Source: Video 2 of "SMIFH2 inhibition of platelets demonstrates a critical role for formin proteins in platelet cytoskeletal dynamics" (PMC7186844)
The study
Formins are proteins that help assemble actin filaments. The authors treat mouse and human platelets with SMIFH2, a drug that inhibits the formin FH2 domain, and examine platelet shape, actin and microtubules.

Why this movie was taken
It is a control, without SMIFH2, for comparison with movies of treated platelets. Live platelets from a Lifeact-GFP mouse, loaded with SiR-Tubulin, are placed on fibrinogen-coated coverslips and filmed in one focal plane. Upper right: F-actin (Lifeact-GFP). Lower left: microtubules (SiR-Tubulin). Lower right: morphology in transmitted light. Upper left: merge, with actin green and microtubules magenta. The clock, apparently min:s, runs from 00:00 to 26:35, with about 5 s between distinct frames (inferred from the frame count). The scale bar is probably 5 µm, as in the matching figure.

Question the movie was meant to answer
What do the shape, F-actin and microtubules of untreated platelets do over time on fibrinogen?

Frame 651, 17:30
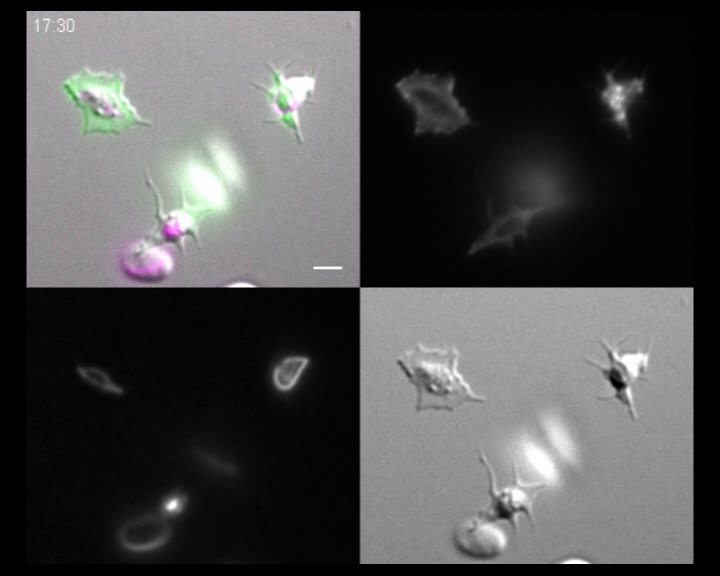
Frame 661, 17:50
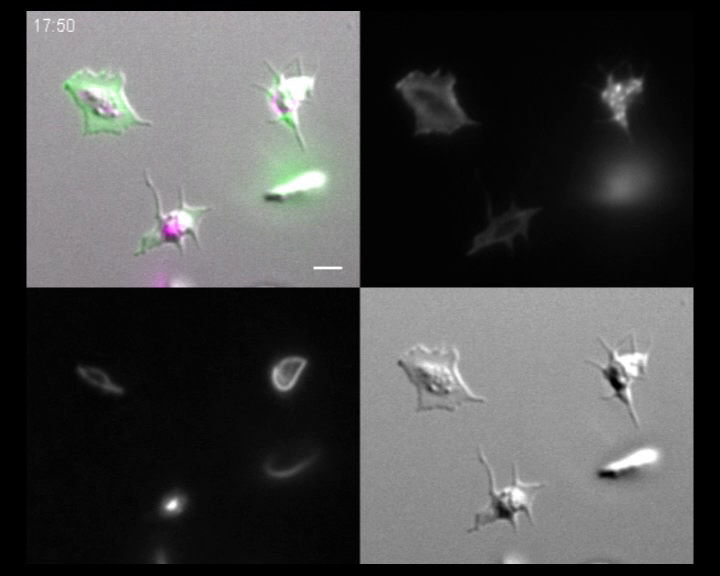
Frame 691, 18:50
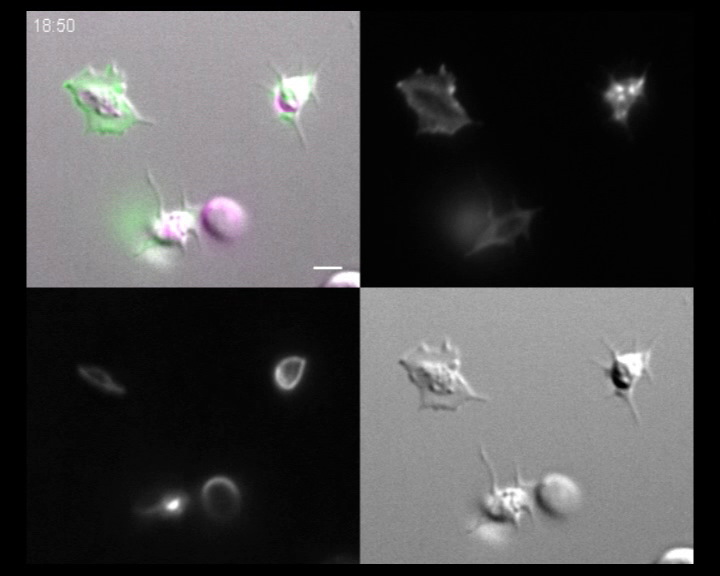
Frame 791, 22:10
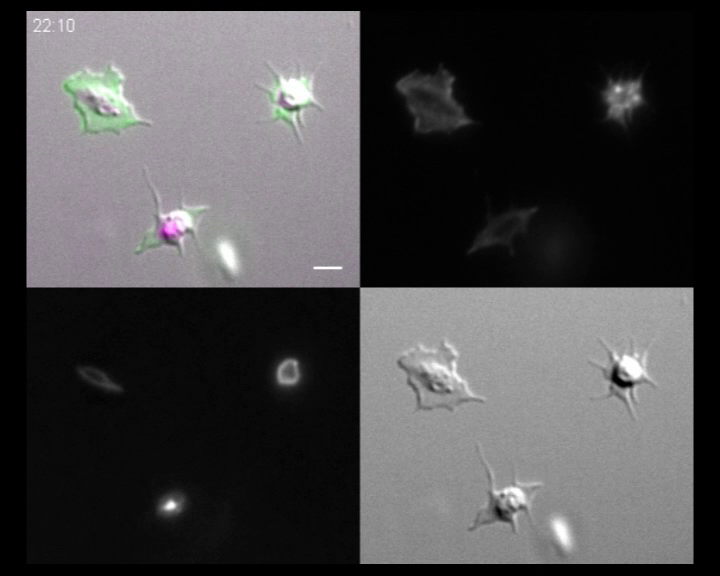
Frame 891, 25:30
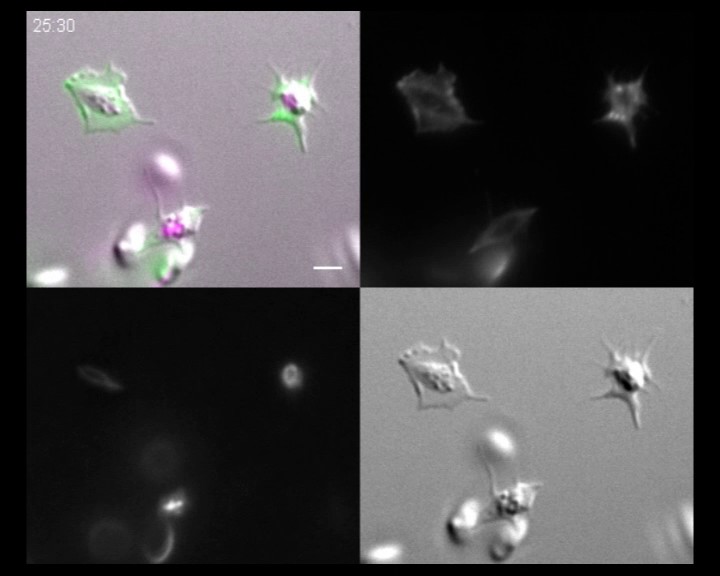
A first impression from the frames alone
Marginal band closes down as a smooth, shrinking ring, with little folding. Seen: the band goes from a D-shaped loop (17:30) to a teardrop, then to a slightly notched ring (22:10), then to a very small ring by 26:05. It stays one closed outline with no figure-eight. The first platelet's band instead folded into a figure-eight and then a lens, and the second's was already a compact mass. Established knowledge: bands can coil when motors lengthen them or when the cortex contracts. Inference: a ring that loses much of its perimeter without visible folds must be overlapping itself into more turns or losing polymer. Overlap should raise signal per unit length, so the notes' conclusion of bleaching without polymer loss is not yet secure here. Two mechanisms of band compaction may coexist in one control. Tilt and a single focal plane are the main alternatives.

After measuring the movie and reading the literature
One platelet's microtubule ring shrinks, keeping most signal
In one of three attached platelets in a control movie, the visible microtubule ring closed to about half its outline in six minutes while losing less label than the shortening alone would suggest, which hints at coiling or folding partly out of focus but does not prove it.

Resting platelets keep their disc shape with a marginal band of microtubules, which moves inward and coils on activation. The question was whether the third platelet in this control movie closes its band differently, as a smooth shrinking ring, and whether that means extra turns or lost polymer. The decisive tests (z-stack, bleaching control, turn counting, inhibitors) cannot be run on this movie, so mechanism and cause are untested.

The shrinkage is real, in 1 of 3 attached platelets here and 0 of 1 in Video 1. The visible centreline fell from 88 to 44 pixels between 17:50 and 23:50: a plateau at 80-76 pixels until about 21:30, then a fast step. From about 25:50 the lumen is unresolved.

'Little folding' is less secure. No figure-eight is visible, whereas the same deconvolution shows folding clearly in platelet 1. Yet the band is kinked at first, its lumen holds haze that well-oriented rings lack, and one side later blurs outward. Some label therefore lies out of focus.

In the step, visible perimeter falls 43% and total signal 26%, so total per perimeter rises 1.31-fold (1.26-1.36) without correction, or about 1.26-fold with deconvolved outlines. With the plateau's fading rate, 73.7k counts are expected if label is conserved and 41.9k if lost with length; 67.2k was seen. Contrary measurements matter: ridge brightness rises only 1.12-fold, and the rms radius of all label falls 25%, the same as the signal. The retained signal is thus partly haze, as an out-of-plane band would give, and a visibly thicker ring is not shown.

Bleaching stays unresolved, as the first reader warned. Platelet 1 and Video 1 fade with little shortening, but platelet 2 does not fade in this window. Rigid tilt fits the axes in the steepest minute, but a simulated tilt predicts doubled edge width, which is not seen; late tilt is likely.

The paper already reports 'twisting and contraction of the microtubule coil'; Figure 3 shows folding and stacking, and Supplementary Figure 1 shows small closed rings in fixed controls. Myosin- and Rho-kinase-dependent ring constriction is measured in fixed mouse platelets. What is left is one live time course. Two key coiling papers could not be opened.

I conclude this is most likely known internal contraction and coiling seen in one plane (about 55%). A second compaction mechanism is not shown.

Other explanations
1. Polymer or label loss as the main change, about 20%. For: over 17:50-25:30 total per perimeter is nearly flat (x1.05); rms radius and total fall equally in the step; platelet 2 argues against uniform bleaching. Against: visible-outline budget above; before the step, total fell 24% with only 12% shortening, so loss and shortening are uncoupled. Some loss beyond plateau fading (about 9%) is likely.
2. Mainly rigid tilt/defocus of an unchanged ring, about 15%. For: 21:22 to 22:26 the major axis falls 36.5 to 29 px with the minor axis 25.7 to 25; one-sided blur later. Against: a simulated 42-degree tilt reproduces those axes but predicts end half-widths doubling from 3 to 6 px (assumed geometric blur); observed median went 3.8 to 4.1 px. Later both axes shrink. Tilt probably dominates after about 25:00.
3. A second, non-folding compaction mechanism, about 7%: 1 of 4 control platelets, with folding poorly visible in this plane and a kink at the start.
4. Display artefact, about 3%: ring 3 is below saturation and background (0 to 12) is subtracted; unknown display gamma is not excluded.

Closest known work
Nearest opened: PMC9860818: thrombin-stimulated mouse platelets; microtubule ring 'constricted to the cell center', 0.85 um in wild type, 1.23 um with Y27632, 1.39 um with blebbistatin. Same: a closed tubulin ring tightening around the centre. Differs: fixed, suspension, thrombin. Left as new: only a live time course (plateau then step) with a label budget on fibrinogen, in one cell.
PMC6678703 (opened): review; coil compressed to the centre, folds, then depolymerises.
PMC11285727 (opened): review; motor-driven elongation and coiling versus cortical tension rising faster than cross-linkers unbind.
PMC5860797 (opened): models the coiled band as an out-of-plane overcurved circle.
PMC3897189 and PMC5410777, the key coiling papers, were not available, so whether they already show this is unknown.

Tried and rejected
Uniform bleach correction: rejected, as platelet 2 does not fade in the window. Per-frame display normalisation: unlikely, since platelet 1 dims before a brighter cell attaches. Blur as the cause of the apparent density rise: too small, and deconvolved outlines give x1.26. Rms radius as an independent size measure came out against stacking and is kept as contrary evidence. Perimeters after about 25:40 discarded. The tilt simulation uses an assumed geometric blur. A check crashed; a check lost its deconvolution panels; both were rerun. A check's last table was cut off and repeated in a check. My earlier statement that SMIFH2 rings lack orderly closure was withdrawn: not measured.

